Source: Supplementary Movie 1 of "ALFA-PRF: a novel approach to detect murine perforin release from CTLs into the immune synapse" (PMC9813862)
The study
The authors put a short ALFA-tag on the amino-terminus of mouse perforin, the pore-forming protein of cytotoxic T cells, and test whether a fluorescent anti-ALFA nanobody added to the medium can be used to follow it in live cells.

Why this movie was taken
It is the nanobody-present condition, paired with another movie of cells pre-incubated with nanobody and then washed. Primary mouse OT-I CD8 T cells express ALFA-tagged wild-type perforin and Lifeact-mScarlet (red, actin). Green is the FluoTag-X2 anti-ALFA Atto 488 nanobody, which binds the tag. Cells settle on glass coated with activating anti-CD3/CD28 antibodies and are imaged live by TIRF, which shows only the region close to the glass. Single merged panel; one frame every 5 min for 45 min (clock min:s; by the protocol, 0 is about 3 min after adding cells). Scale bar 10 µm.

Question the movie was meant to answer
With nanobody in the medium, does the green signal at the glass change over time, and where does it lie relative to the cells and their actin?

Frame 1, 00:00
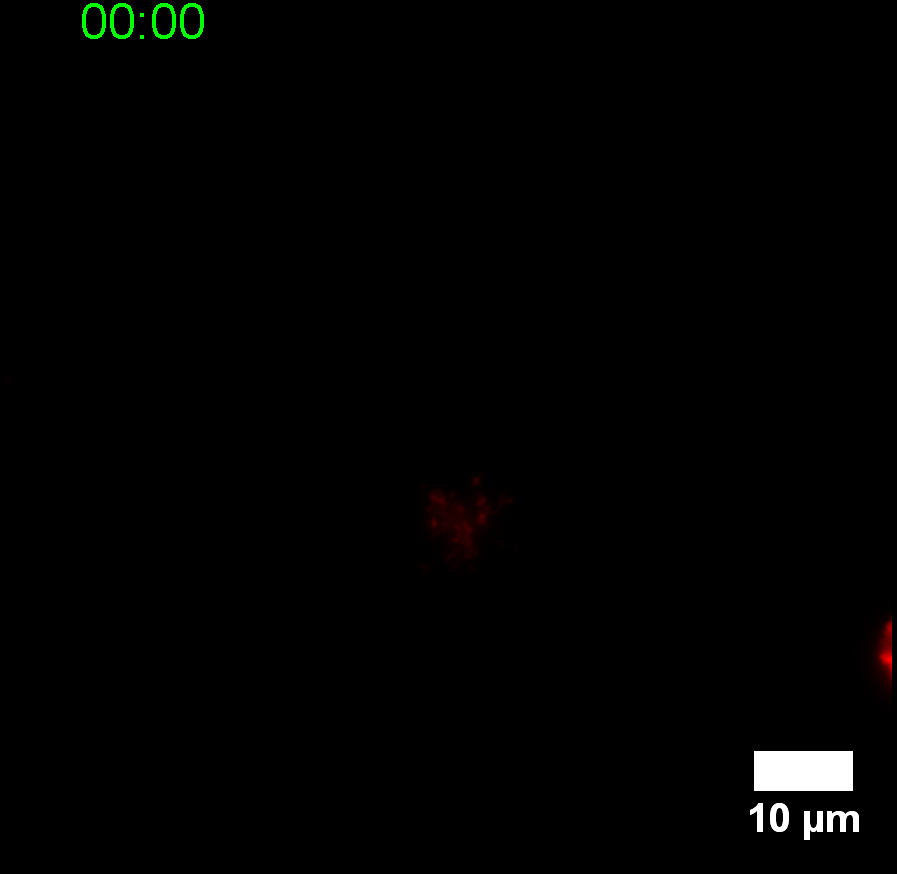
Cytotoxic T cells kill by releasing perforin and granzymes from acidic lytic granules into the tight cleft of an immune synapse. Normally T-cell receptor engagement makes the cell flatten and push actin into a peripheral ring. Granules then travel along microtubules to the actin-poor centre and fuse, and perforin inserts into the target membrane, letting granzymes in. Here anti-CD3/CD28 glass replaces the target, so the trigger is present but there is no target membrane to perforate. The nanobody should not cross intact membranes, so perforin in sealed granules should stay unlabelled until fusion exposes its ALFA tag. The nanobody could also enter by endocytosis and meet the tag inside the cell, so signal alone will not prove secretion.

At this point the T cells are only beginning to engage the glass. One cell touches it through a faint cluster of Lifeact-mScarlet spots about 8 µm across, probably small protrusions making first contact, without an actin ring. A second cell, cut off by the field edge, has much stronger actin signal near the glass, from closer contact or higher expression. No nanobody accumulation is visible beneath either cell or on the bare glass, so there is no detectable exposed perforin yet, and little nonspecific sticking at this display setting.

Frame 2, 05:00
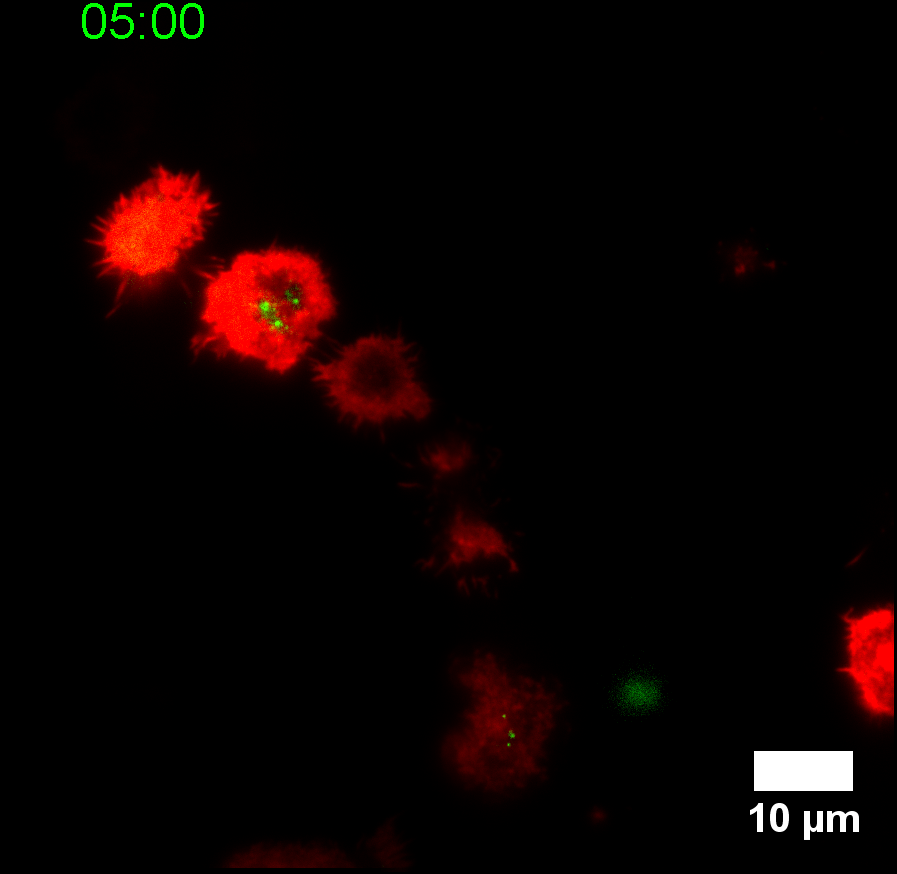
The T cells are now forming synapses, and at least two have nanobody-accessible perforin at the glass. Several cells have landed since the last frame, at different stages: one grips the glass with spiky, filopodia-like protrusions, its neighbour has a broad contact about 13 µm wide with a patchy actin-poor centre, and a dimmer cell has a clear actin ring. The cell from the first frame probably still makes only a ragged contact.

In the broad contact, bright nanobody spots with a faint halo sit in and beside the actin-poor region, where granules are expected to fuse. A dimmer spread cell has a few tiny spots. Rapid, central appearance favours granule fusion exposing tagged perforin, which may stay in clumps or particles, but early endocytic uptake remains possible. The ringed cell has no spots, so clearing actin does not guarantee release. The spiky cell's diffuse tint could be bleed-through, and the isolated, actin-negative nanobody haze may be a leaky dead cell.

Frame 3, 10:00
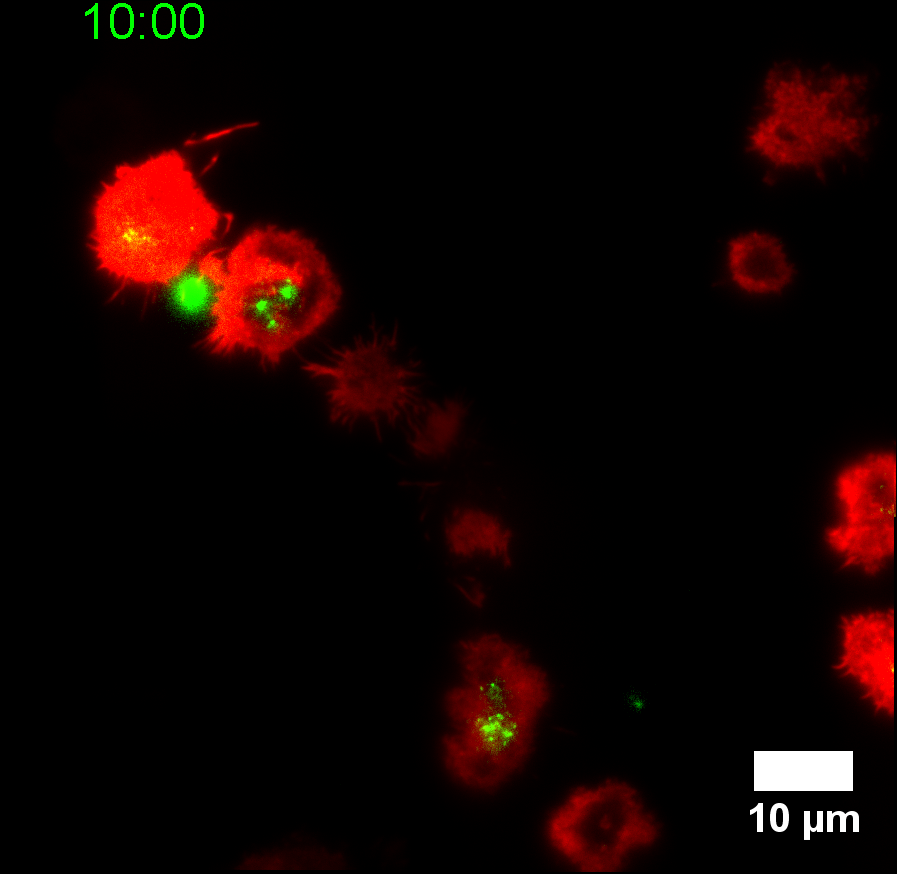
Exposed perforin is building up beneath the cells that already had it, and more cells are joining them. The dim spread cell has gone from a few tiny spots to a dense focus about 4-5 µm wide plus a smaller, fainter one about 2 µm wide further along its contact. That suggests repeated granule fusion in more than one zone rather than a single burst. The broad contact has matured: its actin now forms a clearer rim around a wider clearing, and its nanobody signal, roughly doubled, has gathered into three brighter clusters, from added release, merging particles or both. Continued labelling or uptake of nanobody could also contribute.

The formerly spiky cell has rounded out its contact and gained discrete spots above its diffuse tint, and a cell at the field edge shows a few faint ones. Two recent arrivals, a small round cell that touched only through faint points at 05:00 and a larger one below the dim spread cell, now have actin rings but no clear spots. The first-frame cell has pulled into a compact contact without a ring. The earlier ringed cell has lost its clearing, so synapses can relax without detectable release. The intense blob between two cells is probably a nanobody-filled dead cell or debris, not secretion.

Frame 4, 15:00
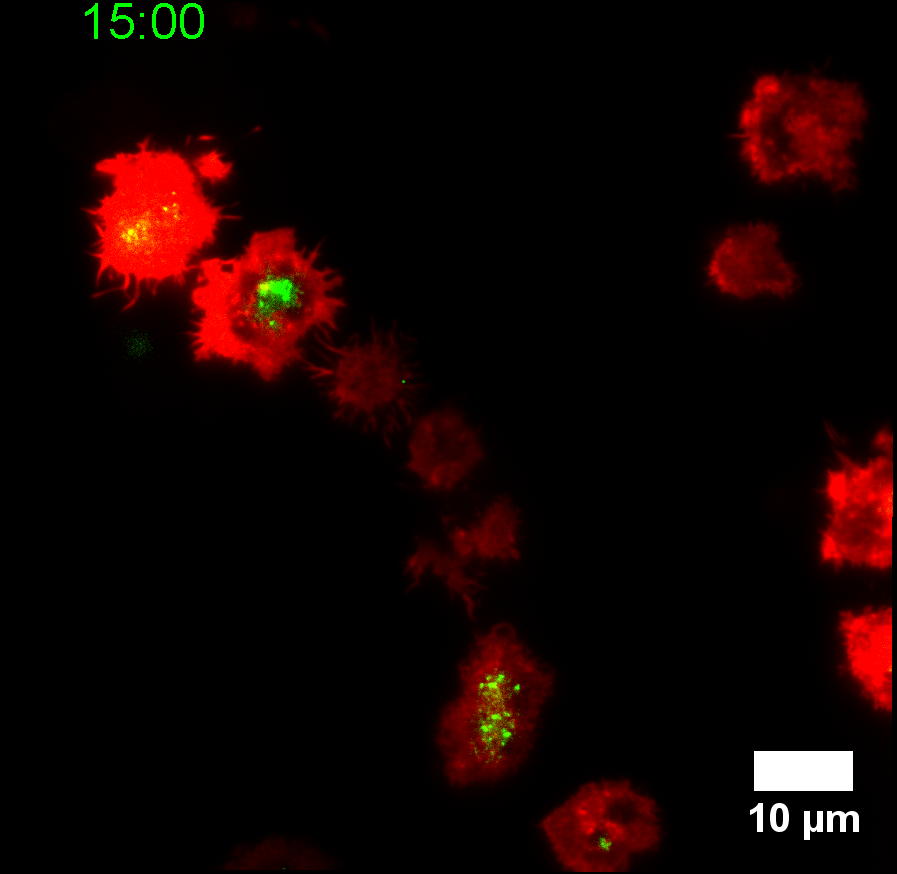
Exposed perforin keeps building up, and one of the two ringed but spot-free cells has now gained its first compact cluster, about 1-2 µm wide, near the middle of its contact. Its actin clearing was present at least one frame earlier, consistent with clearing first and granule fusion later. The other ringed cell, the small round one, has filled in its centre with no clear spots, so a ring does not commit a cell to detectable release.

In the broad contact, the three clusters have become one larger central mass with a diffuse halo, still framed by actin. Inward movement plus further release probably explains this, though five-minute gaps hide single fusions. The dim spread cell's two foci have joined into one band about 9 µm long, with roughly 40% more signal, so exposure has filled in between them, or labelled material has spread. The brightest cell also has more spots.

The intense blob has gone, leaving only faint haze nearby, which suggests a loosely attached dead cell or debris. A lone spot at a spiky cell's edge could be a stuck particle.

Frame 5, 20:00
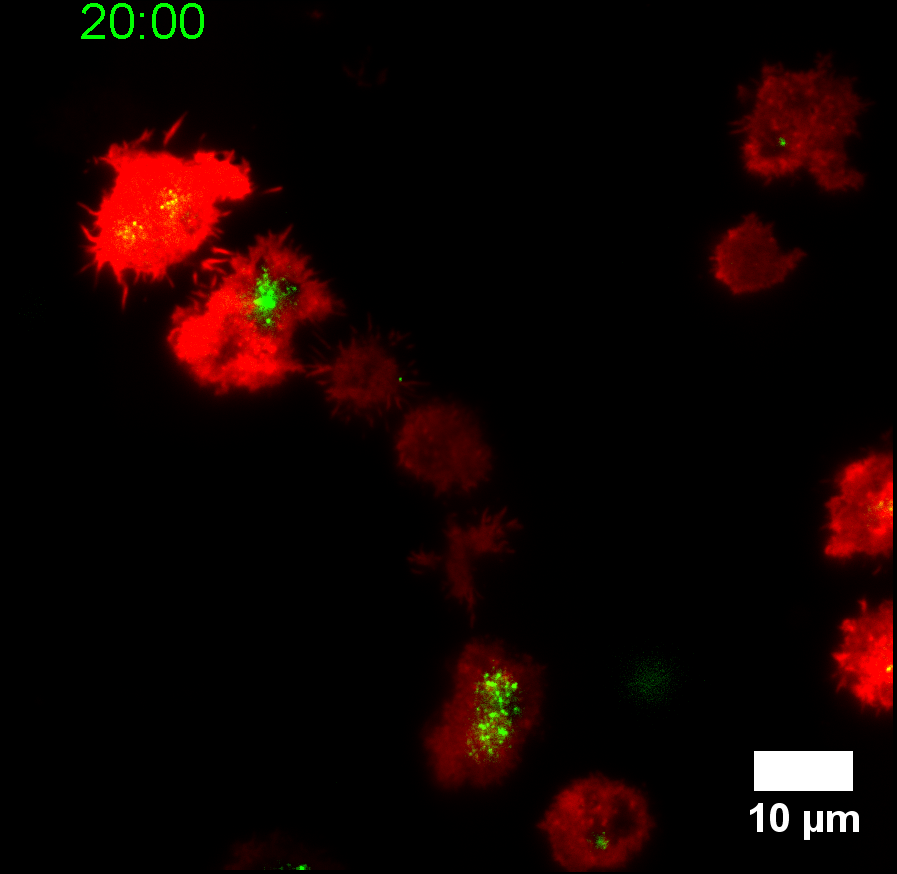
Exposed perforin now seems partly uncoupled from the synapse's shape. The broad-contact cell has lost its symmetric actin ring: it has spread to one side, actin has refilled much of the clearing, and only small actin-poor gaps remain. Its nanobody-labelled mass has barely moved, so it now sits off-centre as a compact core with scattered spots. The cell is probably breaking symmetry and starting to crawl, while released perforin stays stuck to the glass or membrane, though labelled compartments inside the cell could also lag behind.

Release is still starting elsewhere. A previously spot-free cell gains one small spot in a local actin-poor patch, so a full ring is not needed. The brightest cell's second cluster has grown, and the edge cells show more signal. The compact cluster in the lower ringed cell has not grown, and its largest clearing remains empty, so clearing alone does not set the site.

The spiky cell's lone spot has hardly moved, supporting a stuck particle.

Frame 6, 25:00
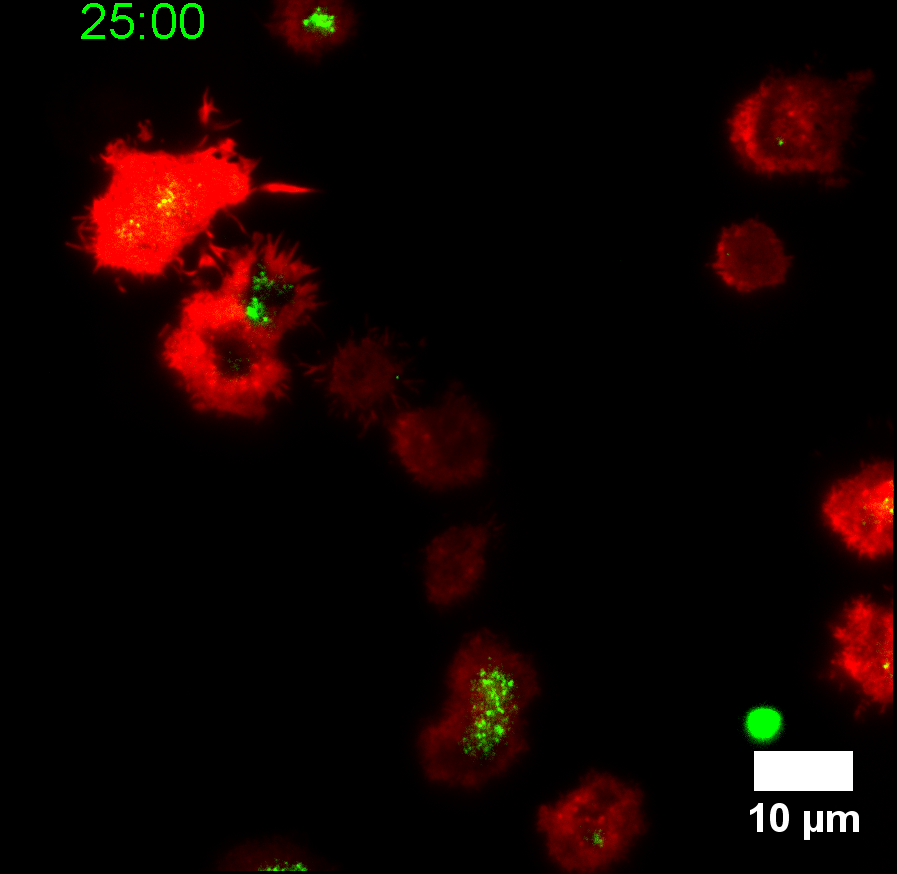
Release is now starting at new sites while several older perforin deposits level off. A cell at the field's upper edge, where only faint protrusions touched the glass at 15:00 and 20:00, already has a dense nanobody cluster about 3 µm wide. It probably released perforin within minutes of spreading. Earlier nanobody uptake is an alternative, but cells preloaded with nanobody and washed show no such spots in the companion movie.

The broad contact now has two lobes of unequal Lifeact brightness. The brighter lobe has opened a round clearing about 4-5 µm wide holding only faint spots, consistent with early release into a fresh actin ring. The dimmer lobe keeps the older perforin, now split into a compact core and scattered spots with less halo. Together the lobes cover only about 190 µm², against 150 µm² for the original contact, so one cell building a second synapse beside its first fits better than a second full contact, though a newcomer is not excluded.

The dim spread cell's band and the upper cell's single spot have barely changed, the latter despite reshaped actin. The lower ringed cell has largely refilled its clearing while keeping its cluster, so exposed perforin outlasts the actin opening. The intense actin-negative disc is probably a dead cell or debris.

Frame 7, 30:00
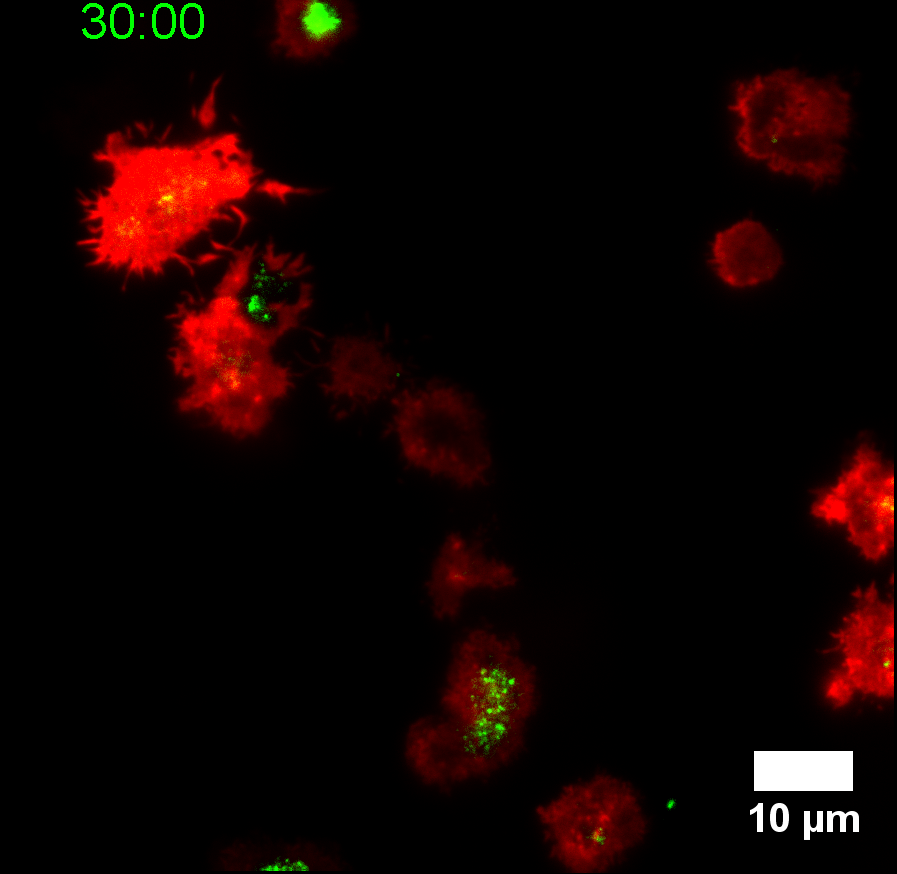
The synapses keep remodelling their actin, and the strongest new perforin exposure is in the recent upper-edge arrival, whose nanobody cluster has filled into a mass about 4 µm wide with more than twice the signal. Such growth after contact favours continuing release over pre-labelling alone, though further nanobody binding or uptake could contribute.

In the two-lobed contact, the brighter lobe has closed its clearing within five minutes. Its faint spots have nevertheless increased several-fold while actin concentrated around them, although they remain much weaker than the older deposit. Re-covering by actin therefore has not stopped nanobody-labelled perforin from accumulating there. The dimmer lobe instead has a wider clearing edged by thin, finger-like actin, and its perforin core stays put while losing nearly half its signal. The whole contact has returned to about 150 µm², so one cell is probably shifting its weight onto the newer lobe and retracting from the older one.

The dim spread cell's band and the lower ringed cell's cluster persist without growth. Two cells without clear spots also remodel: one reopens an actin-poor centre, the other becomes lobed and probably motile. The intense disc has vanished, supporting a loosely attached dead cell or debris.

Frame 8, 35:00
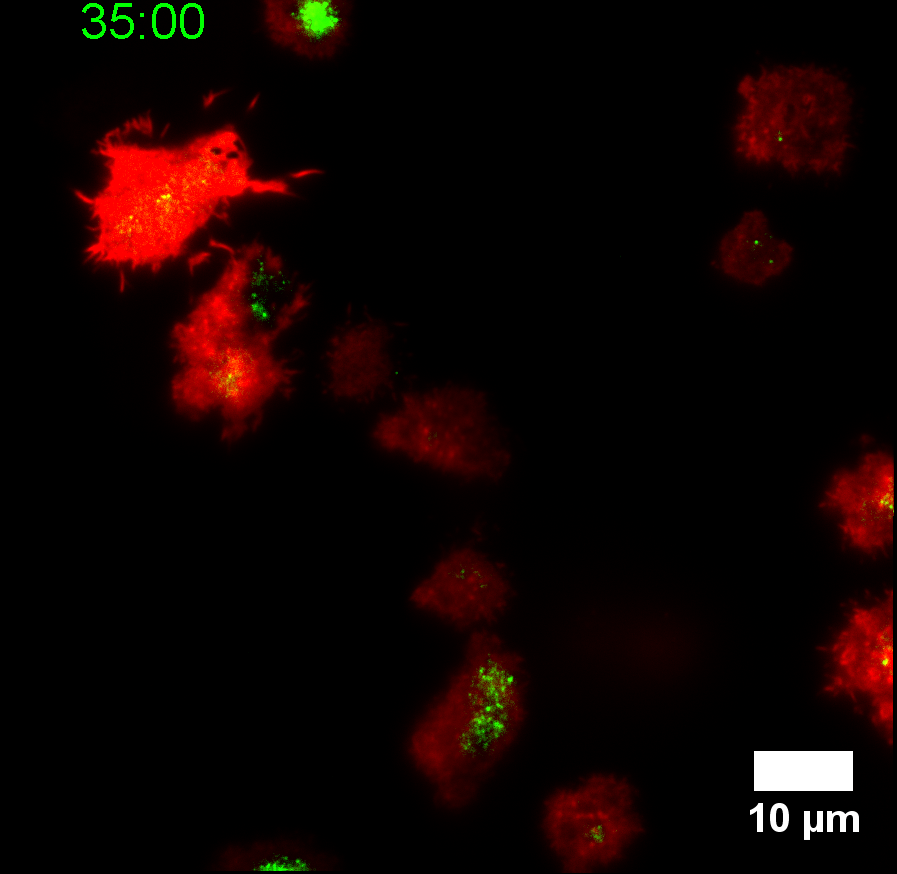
Perforin exposure is now starting in late responders. Two cells without clear spots five minutes ago have gained them: the small, round-contact cell shows two discrete points, and the lobed cell, which has spread back into a compact contact, shows a loose group of faint ones. Neither has an obvious actin ring, so a few granules probably fused through small gaps in the actin mesh, although labelled endosomes reaching the membrane could look similar.

The brighter lobe of the two-lobed contact has about tripled the signal of the cluster where its clearing closed, so exposure there continues beneath dense actin. In the dimmer lobe the older core has shrunk and lost a further 40% of its signal, perhaps through dispersal, re-uptake, lifting from the glass or bleaching. Opposite trends a few micrometres apart argue against a simple loss of focus or uniform bleaching as the whole explanation. The two edge-cut cells on the far side of the field also show more spots, partly because slight drift brings more of them into view.

The dim spread cell reshapes around a nearly fixed perforin band, again showing deposits uncoupled from cell outline. The cell that had reopened its centre has filled it without clear release.

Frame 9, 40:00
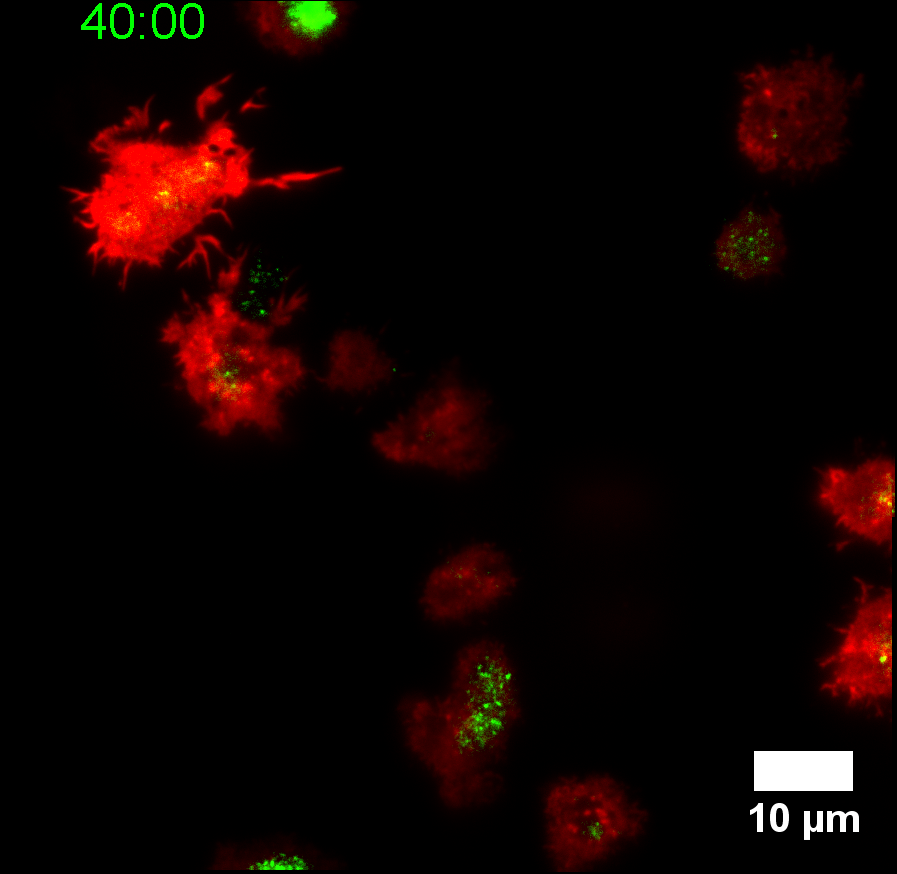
The small round cell has moved from sparse to widespread perforin exposure: its two spots have become about twenty, spread across nearly the whole contact, with signal up roughly tenfold and no actin ring or central clearing. Many granules probably fused at separate sites through a thin actin mesh. Labelled endosomes gathering at the membrane, or nanobody leaking into a damaged cell, could look similar. The other late responder shows no such build-up, and its few spots have faded.

In the two-lobed contact, actin has withdrawn from the older perforin deposit, leaving it almost bare between finger-like remnants. Its spots stay in roughly the same place, though the core is looser and dimmer. This favours released perforin stuck to glass or left-behind membrane over compartments carried inside the cell, although an actin-poor membrane could still cover it. A single contact of about 140 µm² remains beside it, close to the original size, so one cell has probably crawled off its first secretion site.

The upper-edge cell's cluster is still growing, by about a quarter. The brightest cell's labelled clusters hold steady, and the dim spread cell's band stays put as its contact becomes lobed.

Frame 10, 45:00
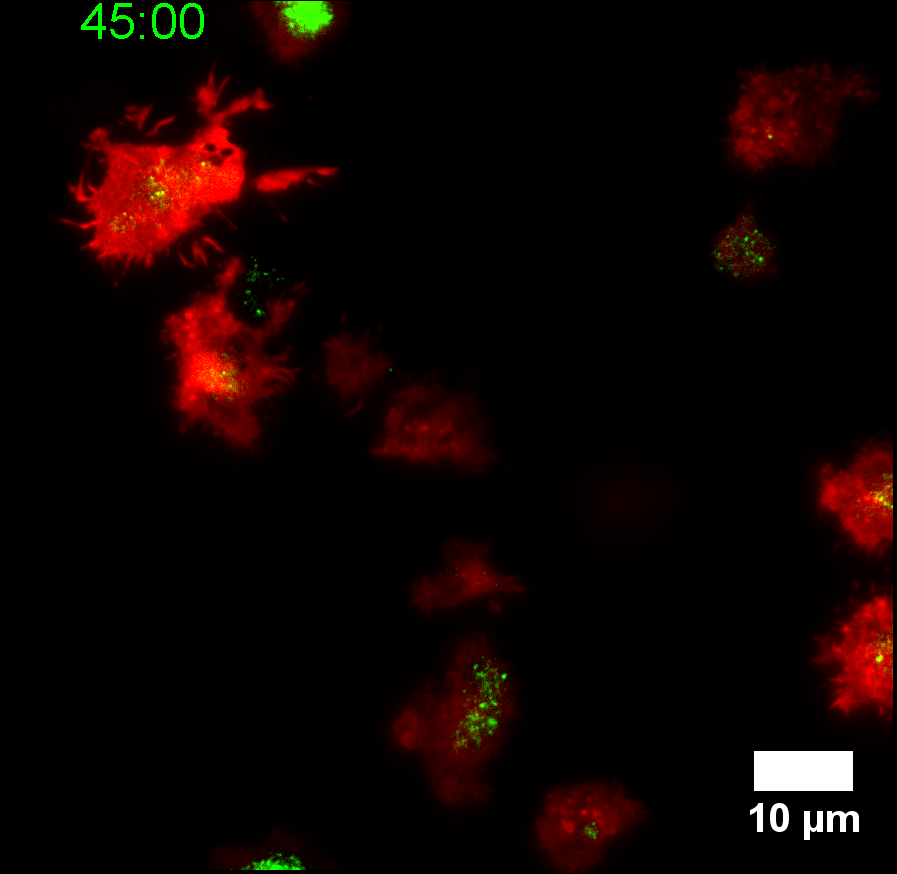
The synapses have diverged: perforin signal still rises in some, holds in others and fades at older sites. The deposit abandoned by its cell remains bare of actin for a second frame, with its spots in nearly the same arrangement and about a fifth dimmer. This strengthens the case for released perforin held on the glass or on membrane remnants. The cell that probably left it, now centred about 8 µm from its original contact, concentrates actin beside and over its newer cluster, which has brightened by more than half. Labelled perforin and dense actin can therefore coexist.

The small round cell keeps its scattered spots as its contact shrinks and tapers, without further build-up. That fits a burst of fusion that has ended better than steadily worsening leakage. The dim spread cell's band also persists but has lost about a quarter of its signal. In the brightest cell, Lifeact has dimmed while total nanobody signal held and its clusters look sharper, so bleed-through can explain little of the signal now. One long protrusion now looks separated from the contact, perhaps through a link lifted off the glass.

Overall, nanobody signal rose at different times in different cells, often lasting beyond the actin opening, but endocytic labelling remains possible.

